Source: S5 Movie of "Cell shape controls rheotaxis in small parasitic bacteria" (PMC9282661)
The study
Mycoplasma pneumoniae is a small wall-less bacterium that sticks to surfaces and glides with a membrane protrusion, the attachment organelle, at its leading end. The authors put cells on glass in a flow chamber driven by a syringe pump and film how they move with and without a controlled flow.

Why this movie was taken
It looks at small particles made of an attachment organelle that has come away from the rest of the cell body. More of these can be made by repeatedly forcing a cell suspension through a syringe needle; the caption does not say how this sample was made. Strain probably wild-type M129. Phase contrast, single panel, no fluorescent marker. Blue arrows at the beginning mark detached organelles. Flow is 1.7 mm/s, from the right, throughout (label "Flow ON"). Field 64 × 48 µm (about 0.1 µm per pixel). The clock reads 00:49 at the end, probably min:s; no clock is visible in the first frame. Experiments with this species were normally at 30 °C.

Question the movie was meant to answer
How do detached attachment organelles behave on the glass under flow, and does this differ from other cells in the field?

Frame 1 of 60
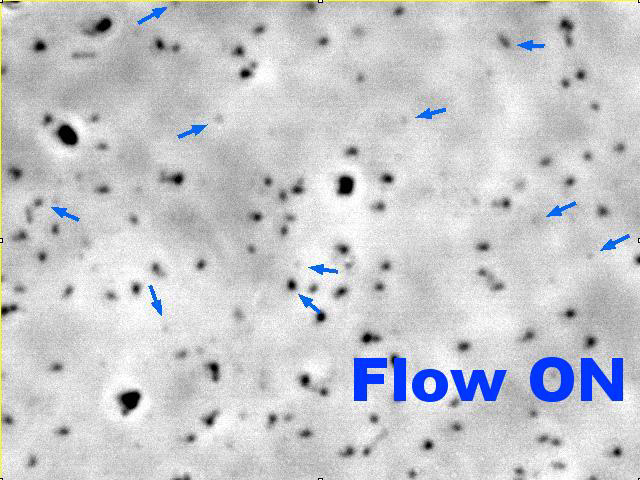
Mycoplasma pneumoniae is a wall-less bacterium that pulls itself over surfaces with one polar machine, the attachment organelle. From other work, the organelle's membrane carries P1 adhesin complexes that bind sialylated sugars, probably supplied here by serum glycoproteins on the glass. An internal protein core supports it, and gliding is thought to come from cycles of binding, pulling and release powered by the cell's energy supply. The cell body trails behind and bears much of the drag.

Separating the organelle from the body asks whether it holds and moves by itself, and whether responding to flow requires a trailing body for the current to push on. In mutants lacking the protein P41, detached organelles can glide away, so independent movement is plausible.

Here, dense dark specks are probably whole cells attached singly or in small groups, and the few large haloed masses are probably aggregates. Most arrowed particles are far fainter and smaller, as expected for fragments with little cytoplasm, although some arrows lie beside darker objects. A few cells have a dark end facing upstream and a paler part downstream, but orientations are mixed. One frame cannot show which particles are gliding, stationary or drifting.

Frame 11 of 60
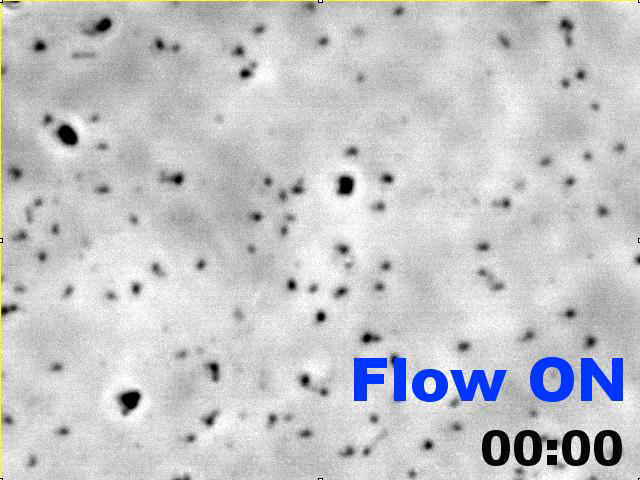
No cell or detached organelle has visibly moved. The clock now reads 00:00, so the opening was probably a held image for the arrows and little or no filmed time has passed. The stillness therefore does not yet show that the adhesins are holding the particles against the current, or that the gliding machinery is idle. This is better treated as the starting map.

With the arrows gone, several of the marked organelles remain as barely visible grey specks on the glass, while nearby whole cells are much darker. Since phase contrast depends on how much material light passes through, this fits fragments that have lost most of their cytoplasm, though it cannot confirm what they contain. The test comes next: a working organelle should travel under its own power, a bound but inactive one should stay put, and a loose one should be swept downstream.

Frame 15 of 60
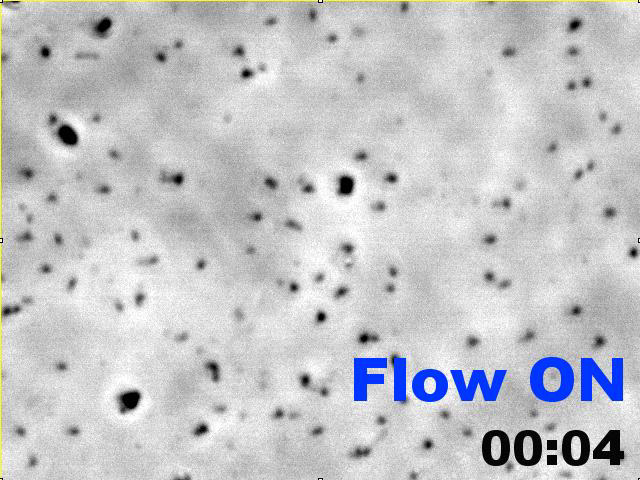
Most whole cells are now gliding upstream, driving themselves against the current rather than being carried by it. Within four seconds many have advanced about 0.5–1.3 µm (roughly 0.1–0.3 µm/s), often along oblique paths. Passive drift would go the other way, so their adhesins must grip and release in turn while the organelle pulls. The large aggregates and some single cells stay put, so the movement is not a stage shift.

One small cell shows how the current may steer: its dark end barely moves while its paler part swings from the upstream to the downstream side within about a second. Probably the attachment organelle acts as a pivot and drag turns the body behind it like a weathervane.

The marked organelles are moving too, but not together. The one midway between the central and oval aggregates gains about 0.6 µm upstream, the one about 9 µm from the central aggregate moves 0.4 µm downstream, and two toward the upstream edge glide 0.6–1 µm mostly downstream. A loose particle would be gone at once, so these are probably gripping and propelling themselves.

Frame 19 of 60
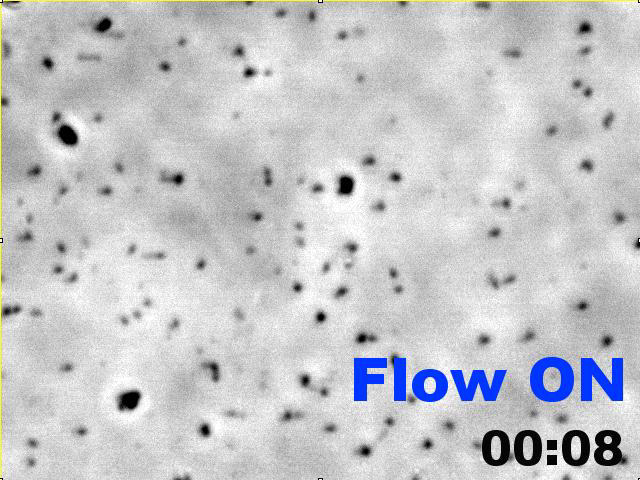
The whole cells keep gliding at a steady pace, typically 0.7–1.3 µm upstream in four seconds, or about 0.2–0.3 µm/s. Such persistence suggests sustained cycles of adhesin binding, pulling and release. Their headings are not uniform: one cell near the upstream edge advances obliquely, while another, toward the downstream edge, travels mostly across the current. Flow therefore biases direction without dictating every path. One cell keeps its dark end upstream and its paler part downstream yet does not advance, as expected if the organelle anchors while drag aligns the body.

The marked organelles keep gliding on headings of their own. The one midway between the central and oval aggregates gains 1 µm upstream and the one 9 µm from the central aggregate goes 0.7 µm downstream. Two toward the upstream edge now turn across the flow, one moving about 1 µm. Another faint particle has slipped out from behind an arrowed dark cell and moves about 1.1 µm across the current, so that arrow probably marked an organelle hidden beside it. Smooth turning in these seconds fits propulsion along a curved path better than jitter or drift.

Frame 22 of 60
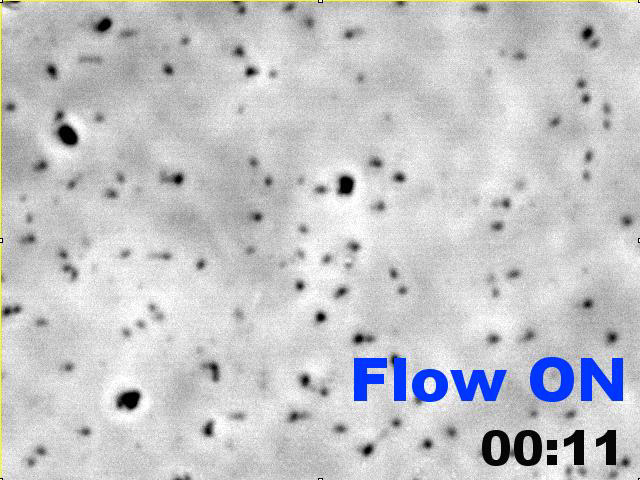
Gliding continues at the earlier pace, with many whole cells advancing roughly 0.5–1.1 µm upstream in three seconds. One cell, however, separates from its neighbour downstream of the central aggregate and travels about 1.5 µm obliquely downstream. Its steady displacement of about 0.5 µm/s suggests gliding rather than release, since the current should sweep a loose cell away almost at once. Upstream movement is therefore a bias, not an obligation.

Several elongated objects now resolve into two bodies, including three near the upstream side that separate mainly across the current. Probably adjoining cells are gliding apart; late division is possible. One of these cells leaves behind a pale body that stays where it was.

The marked organelles show no shared heading. The one beside a stationary cell toward the upstream edge has turned from downstream through across the flow and now goes about 1 µm upstream, most of the way round a small circle. The one 9 µm from the central aggregate still heads downstream, and the one midway to the oval aggregate moves about 0.6 µm obliquely upstream. A full-sized body is therefore not needed for gliding, but without it the path seems to follow the organelle's own curve.

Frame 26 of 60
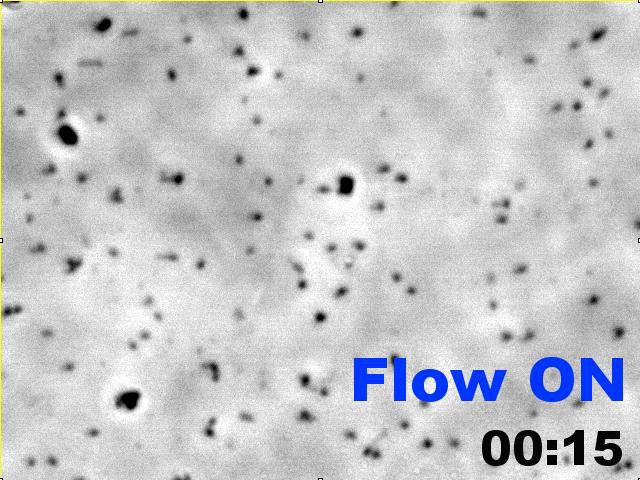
Loss of adhesion and gliding now appear side by side. Between 00:11 and 00:12 a dark cell with a paler partner or end on its upstream side vanishes from the glass, probably because its adhesins let go and the current carried it off. The cell downstream of the central aggregate behaves differently: it continues another ~1.5 µm obliquely downstream over four seconds, slow enough to mean it is still gripping. Most other travelling cells keep gaining roughly 0.8–1.3 µm, many upstream.

Two pairs near the upstream side spread across the flow from about 1.6–2 to 4 µm apart, with both members moving, so each probably has a working organelle.

The marked organelles also hold against the flow that removed the vanished cell, yet go their own ways. The tight-circling one beside a stationary cell turns back across the current by about 1.1 µm, and the one midway to the oval aggregate also moves 1.1 µm across, in the opposite direction. Near the upstream side, a cell glides off and exposes a faint particle at another arrowed site, which creeps about 0.4 µm downstream.

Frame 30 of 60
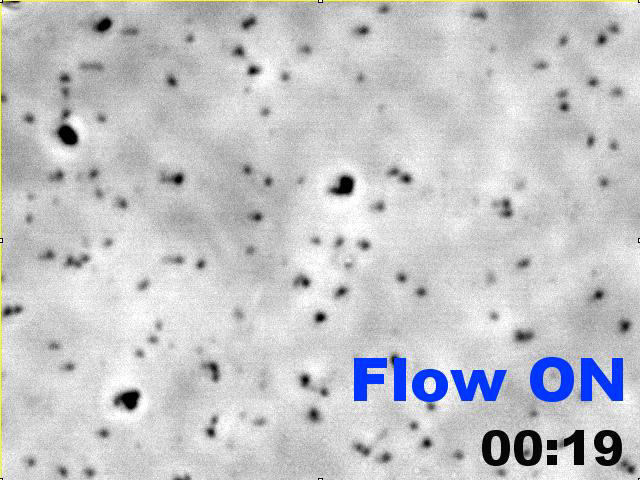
One detached organelle has now driven itself round a complete circle. The particle beside a stationary cell toward the upstream edge is back at its starting place about 17 s after it set off, on a ring of roughly 0.8 µm radius, at about 0.3 µm/s. It moved with and against the current in turn, so drift cannot explain it, and no upstream heading held. Others bend as well: the one nearest the upstream edge turns upstream by 0.6 µm in the opposite sense of rotation, while the exposed one near the upstream side moves 0.8 µm obliquely downstream.

Whole cells still glide into and out of contact. A compact cluster between the two downstream aggregates opens into two bodies about 2.5 µm apart, one creeping obliquely upstream while the other glides downstream at roughly 0.4 µm/s, so each probably has a working organelle. Upstream gliding also brings cells together: one reaches the downstream face of the central aggregate, and another closes on a partner that hardly moves.

Some unmarked faint bodies stay fixed throughout, including a pale spot that one advancing cell uncovers. They may be inactive fragments, remnants or debris.

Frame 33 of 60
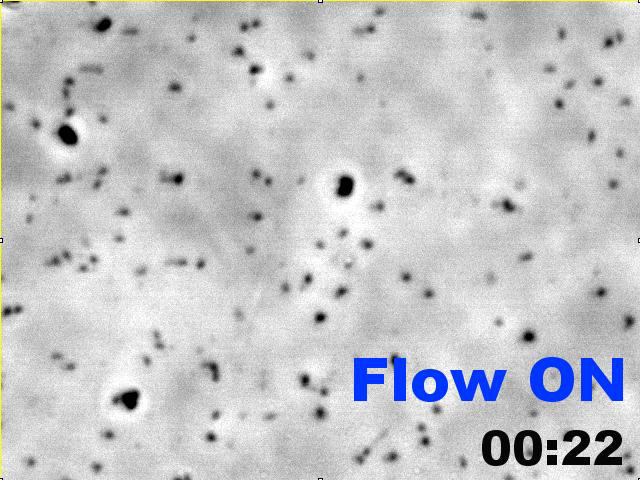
The gliding machinery keeps working with no sign of slowing, and cells now part from and meet their neighbours. Downstream of and across from the central aggregate, a tight pair opens to about 2.4 µm. Its paler member glides downstream at roughly 0.4 µm/s while the darker one edges upstream, so each probably grips and pulls with its own organelle. Near the upstream side, a cell runs up against its nearly stationary neighbour, leaving one compact body, and the cell touching the central aggregate's downstream face can no longer be separated from it. Such contacts may be adhesion, or simply cells sliding over one another.

Detached organelles meet cells too. The one that set out midway between the central and oval aggregates reaches a dark cell after about 5 µm of travel and can no longer be told from it. Along the side margin of the field another moves 0.6 µm upstream, while the one exposed near the upstream side moves 0.4 µm downstream, and the one 9 µm from the central aggregate rounds the far side of a curve. They keep propelling themselves, with no common heading.

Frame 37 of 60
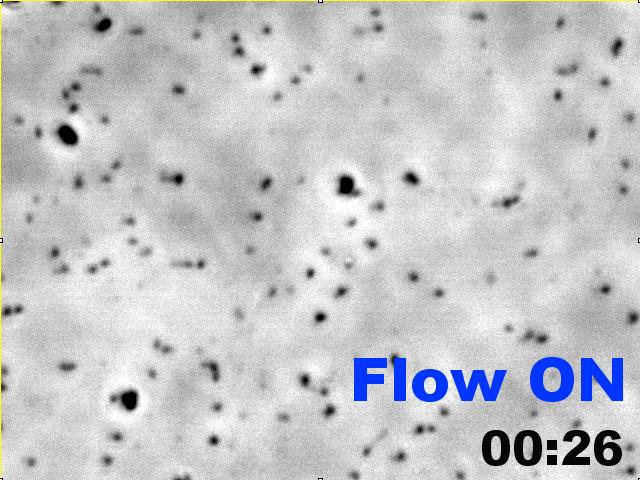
Contacts between cells now look temporary, so their adhesins probably hold mainly the glass, letting bodies slide along or over one another. A dark bump emerges at the upstream side of the central aggregate by 00:25–00:26. It may be the cell that earlier merged with the downstream face, which would favour sliding past over sticking, though its path was hidden.

Between the downstream aggregates, two neighbours exchange places along the flow: the darker one moves about 1.1 µm downstream while the paler one moves about 0.9 µm upstream. Opposite headings at similar speeds point to two separate working organelles. Upstream of the central aggregate, two dark cells gliding upstream draw together into one haloed body.

As the paler cell downstream of the central aggregate moves on, it uncovers a faint particle that glides away from the dark cell beside it, probably the marked organelle that had been hidden by passing cells. The organelle 9 µm from the central aggregate now heads upstream, about 0.6 µm obliquely, having gone downstream earlier. One body-free organelle thus takes both headings under the same current.

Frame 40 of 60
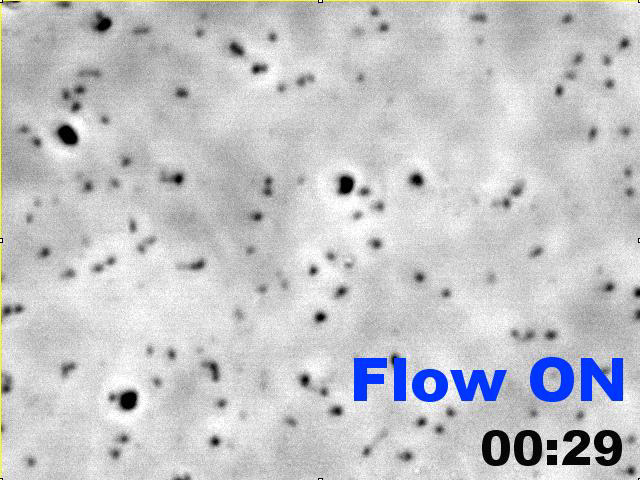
The gliding cells keep their pace, and neighbours that share the same flow behave differently. In a row of three near the upstream side, the leading cell glides about 0.9 µm upstream in three seconds and the trailing one gains about 0.7 µm, while the body between them hardly moves. Their organelles must be at different stages of activity or grip.

The cell beside the central aggregate now stands clear on its upstream side, strengthening the case for temporary contact. Near the upstream edge, a compact object opens into two bodies, one advancing and the other gliding about 1.6 µm obliquely downstream, so flow still only biases heading.

The faint particle uncovered downstream of the central aggregate travels about 0.8 µm obliquely downstream, so it is a gliding particle rather than a bound remnant; it is probably a marked organelle. The tight-circling organelle toward the upstream edge, hard to follow for several seconds, is visible again on its ring. The exposed one near the upstream side moves 0.5 µm obliquely downstream. Their grip and propulsion persist without a body, and an upstream preference still does not show.

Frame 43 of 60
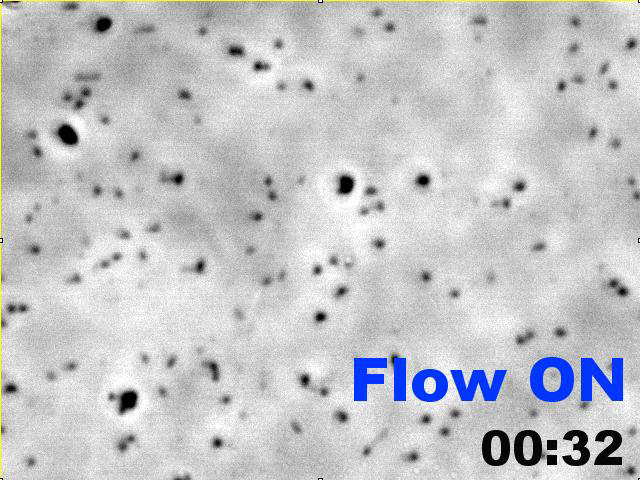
Whole cells still mostly gain ground upstream, while the marked organelles scatter. The one 9 µm from the central aggregate moves 0.5 µm upstream, the one near the upstream side 0.4 µm obliquely downstream, and the two toward the upstream edge 0.4 and 0.9 µm across the flow in opposite directions. A shared current cannot push neighbours apart like this, so each is probably driving itself, with too little body for drag to swing it round.

Between 00:28 and 00:30 a faint particle comes into view on the downstream half and then creeps upstream; whether it landed from the flow or left a nearby cell cannot be told. Near the upstream side an unmarked faint body keeps its place while a neighbouring cell moves about 1.1 µm.

Whole cells still choose different headings. At the upstream edge a dark cell glides steadily about 1.4 µm downstream and meets one coming upstream. In the row of three, the trailing cell closes against the stationary middle body while the leader pulls away. The haloed body upstream of the central aggregate, formed when two cells drew together, gains about 0.6 µm against the flow.

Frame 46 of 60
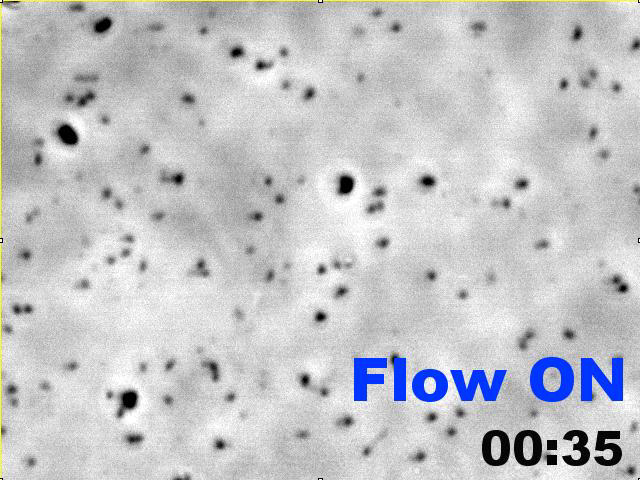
Whole cells are gliding into and out of contact along paths the flow does not dictate. Near the upstream edge, two cells about 2.6 µm apart glide toward each other across the current at roughly 0.35 and 0.5 µm/s and meet as one elongated body. A current cannot push neighbours in opposite directions, so each must be pulling with its own organelle. Contacts also open: at the downstream edge, a compact dark object resolves into two bodies about 1.3 µm apart across the flow. Probably these are touching cells parting, though late division is possible. Several dark, probably whole cells keep their places; they may be paused, or inactive while their adhesins hold.

The tight-circling organelle toward the upstream edge passes its starting place for the second time at about 00:33 and runs 1 µm downstream. Repeating the same ring at about the same pace suggests that its curvature is built in rather than imposed by flow. The organelle exposed near the upstream side reaches a dark cell and is lost against it, after about 3 µm of travel with a downstream component. The one along the side margin instead gains 0.5 µm upstream.

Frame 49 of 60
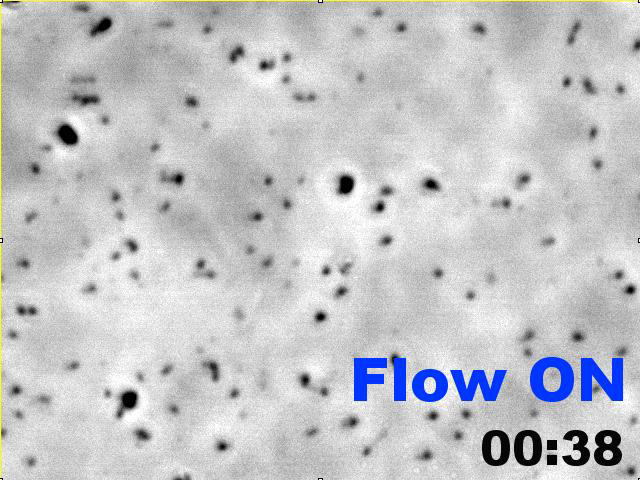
Gliding is still redistributing the whole cells at an unchanged pace. Across and downstream of the central aggregate, one dark cell opens into two bodies about 1.4 µm apart within two seconds, mostly because one member travels about 1 µm downstream. Between the two downstream aggregates, two cells close up across the flow and merge into one curved object, and just upstream of the central aggregate a resolved pair becomes a single compact body. Since M. pneumoniae takes hours to divide, such frequent joining and parting fits motile cells passing one another better than many divisions, though any one split could be a late division.

Two faint particles downstream of the central aggregate, probably marked organelles that had met and parted, now move independently: one goes about 0.7 µm upstream and the other about 0.4 µm. The organelle 9 µm from the central aggregate has turned across the flow again (0.4 µm), and the one on the tight ring moves 0.6 µm across. They bend while whole cells nearby keep gaining ground upstream. Unmarked faint bodies, and some dark cells, stay still.

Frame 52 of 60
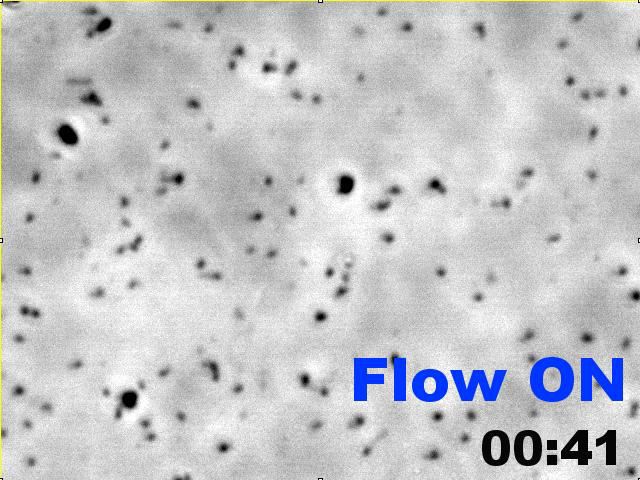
The whole cells are still gliding without slowing, about 0.5–1 µm in three seconds. Near the upstream edge, an elongated pair parts to about 3 µm: one member crosses the flow and the other glides downstream at about 0.3 µm/s, so each probably has its own working organelle. Upstream of one downstream aggregate, two cells advance together about 1 µm obliquely, keeping their spacing. An unmarked faint body on the upstream half stays in place while a darker cell nearby gains roughly 0.8 µm; being stationary, it differs from the marked particles and may be inactive or not an organelle at all.

The marked organelles keep curving. The tight-circling one covers about 0.9 µm obliquely upstream, the one nearest the upstream edge swings about 0.6 µm obliquely downstream, and the one 9 µm from the central aggregate moves 0.5 µm across. From 00:39 a faint particle leaves the dark cell where an organelle was lost earlier and heads off across the flow. It may be the same organelle moving on, though its path under the cell was hidden.

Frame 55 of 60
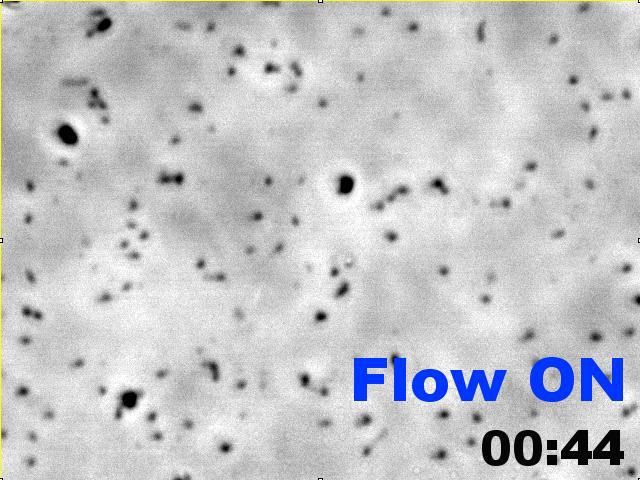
Whole cells keep their pace, mostly upstream, while the marked organelles bend back on themselves. The tight-circling organelle moves 0.9 µm upstream in the same three seconds that the one nearest the upstream edge goes 0.4 µm downstream, both on curves they have followed before. The faint particle that left a dark cell keeps gliding across the current, so it still has grip and drive. An unmarked faint body on the upstream half has not moved, although a darker neighbour gains another ~0.8 µm upstream; it looks bound but unpropelled.

Whole cells again pull independently. Between the downstream aggregates, an elongated object opens by 00:43 into two bodies about 2 µm apart, moving in opposite directions across the flow. Near the upstream edge, one cell leaves its row by gliding ~1.2 µm across the current, and another travels ~1 µm obliquely downstream. Contacts form too: a paler cell draws alongside a stationary dark one, probably pulled there by its own organelle.

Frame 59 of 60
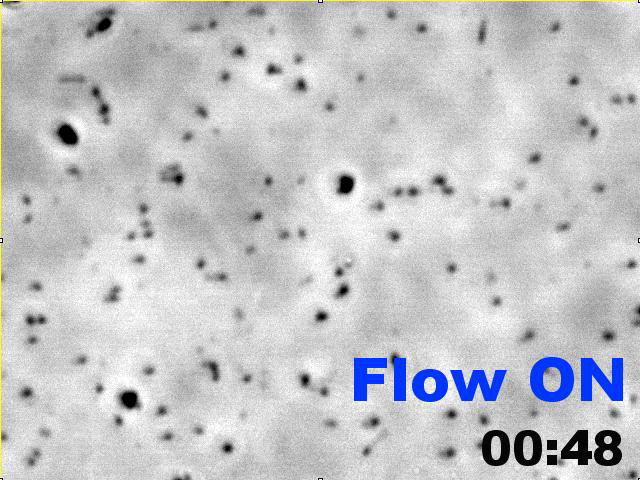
A second detached organelle now closes a circle. The one 9 µm from the central aggregate returns to within about 0.2 µm of where it was at 00:09, after roughly 39 s on a ring of about 1 µm radius, at about 0.15 µm/s. The one nearest the upstream edge has also turned through more than a full circle, in the opposite sense. Rings turning both ways in one current fit self-propulsion along each organelle's own curve. Downstream of the central aggregate, two faint particles glide on curves that bring them together.

Whole cells stay active. Upstream of the central aggregate, two cells in a chain of three advance about 1 µm, but their dark neighbour hardly moves. Downstream of the central aggregate, two cells each move ~1.4 µm in opposite directions across the flow, as separate working organelles would allow. Near one downstream aggregate, a cell shifts ~1.3 µm downstream, elongating at 00:46 before becoming compact again; drag swinging its body around is possible. A cell touching that aggregate also parts from it.

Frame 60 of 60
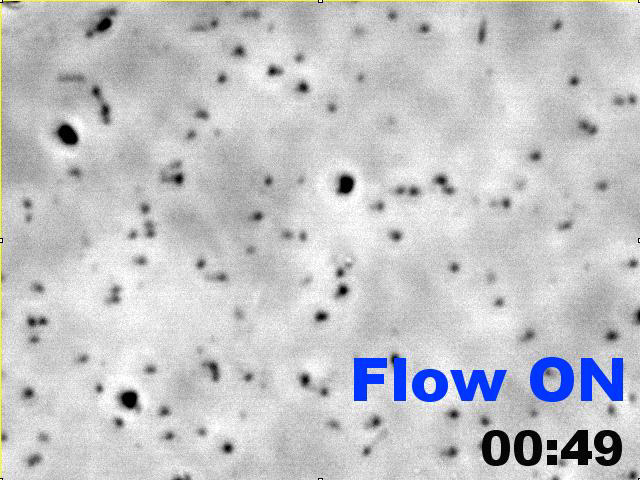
Over this last second the motile cells keep gliding at about 0.2–0.4 µm/s, and the marked organelles that can still be followed continue along their curves by 0.1–0.2 µm. Neighbouring cells continue to pull independently: near the upstream edge a pair closes from about 1.4 to 0.8 µm, and downstream a paler body parts slightly from a stationary dark cell. Another cell moves about 0.4 µm obliquely downstream, so upstream gliding remains a bias.

Over 49 seconds, the marked organelles stayed bound and glided at roughly 0.1–0.3 µm/s, some round and round, with almost no net upstream progress. Adhesion and propulsion therefore both survive without the cell body, but the upstream bias of whole cells does not. Probably drag needs a trailing body to swing the organelle to face the current. The unmarked faint bodies that never moved may be inactive fragments or debris. With flow always on, the movie cannot show whether these organelles would follow the same curves without it.

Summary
Whole *M. pneumoniae* cells glide with a net bias against the current, whereas the detached attachment organelles glide without one. From other work, the organelle binds sialylated sugars through P1 and pulls in repeated cycles. The clock read 00:00 at frame 11, and by about 00:04 many cells were moving upstream. About two thirds of the dark bodies moved at any time, typically at 0.2–0.3 µm/s with no slowing by 00:49. Over half of their steps pointed within 45° of upstream and only about 5% within 45° of downstream; several cells gained 10 µm or more. Some crossed the current or glided downstream, so flow biases heading without fixing it. One cell's body swung from the upstream to the downstream side of its nearly fixed dark end, supporting the idea that drag turns the cell like a weathervane. Cells repeatedly met and parted, and one vanished at 00:11–00:12, probably by losing its grip. The large aggregates and many dark cells stayed in place.

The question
Detached organelles stay on the glass and propel themselves under flow, but they do not share the whole cells' upstream bias. The marked particles that could be followed moved smoothly at about 0.1–0.3 µm/s. One toward the upstream edge circled on a ring of about 0.8 µm radius every 17 s or so, although cells hid part of its path. Another, 9 µm from the central aggregate, closed a ring of about 1 µm radius in roughly 39 s, and a third turned more than a full circle the other way. Of those on more open paths, two gained 3–5 µm upstream and one moved nearly 3 µm downstream. Their average upstream velocity was about 0.01 µm/s, against about 0.12 µm/s for gliding cells. Adhesion and motor therefore work without the body, and the bias probably needs a body for drag to act on. In the study's S1 movie, whole cells have no net heading before flow and a similar upstream bias after it. The limits are few particles, some lost against cells, uncertain identity at arrows beside dark cells, and no flow-off period here.

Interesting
1. Organelles circle in both senses at steady radius. Perhaps each has a fixed bend that a trailing body normally straightens or overrides; work on *M. genitalium* links organelle curvature to gliding behaviour (cited in PMC4833410). I am confident of the circles and unsure of the cause. Electron microscopy of organelles tracked beforehand, and the same particles with flow off, would test it.

2. Some dark cells never leave their places. One on the downstream half keeps its dark end upstream and a paler part downstream from the start until a paler cell draws alongside at about 00:43. Its adhesins may hold without a working motor while drag aligns the body. I am confident it stays put but unsure why. In other work, free sialyllactose released gliding cells but not stationary ones (PMC8498583), so adding it could separate paused from inactive cells.

3. A pale object about 2 µm long, near the downstream edge, stays aligned with the flow while shifting about 2.5 µm mainly across it. It may be an elongated cell whose organelle pulls sideways, or one with two organelles. I am fairly sure of the movement and unsure of the structure. A fluorescent organelle protein would show where the organelles lie.

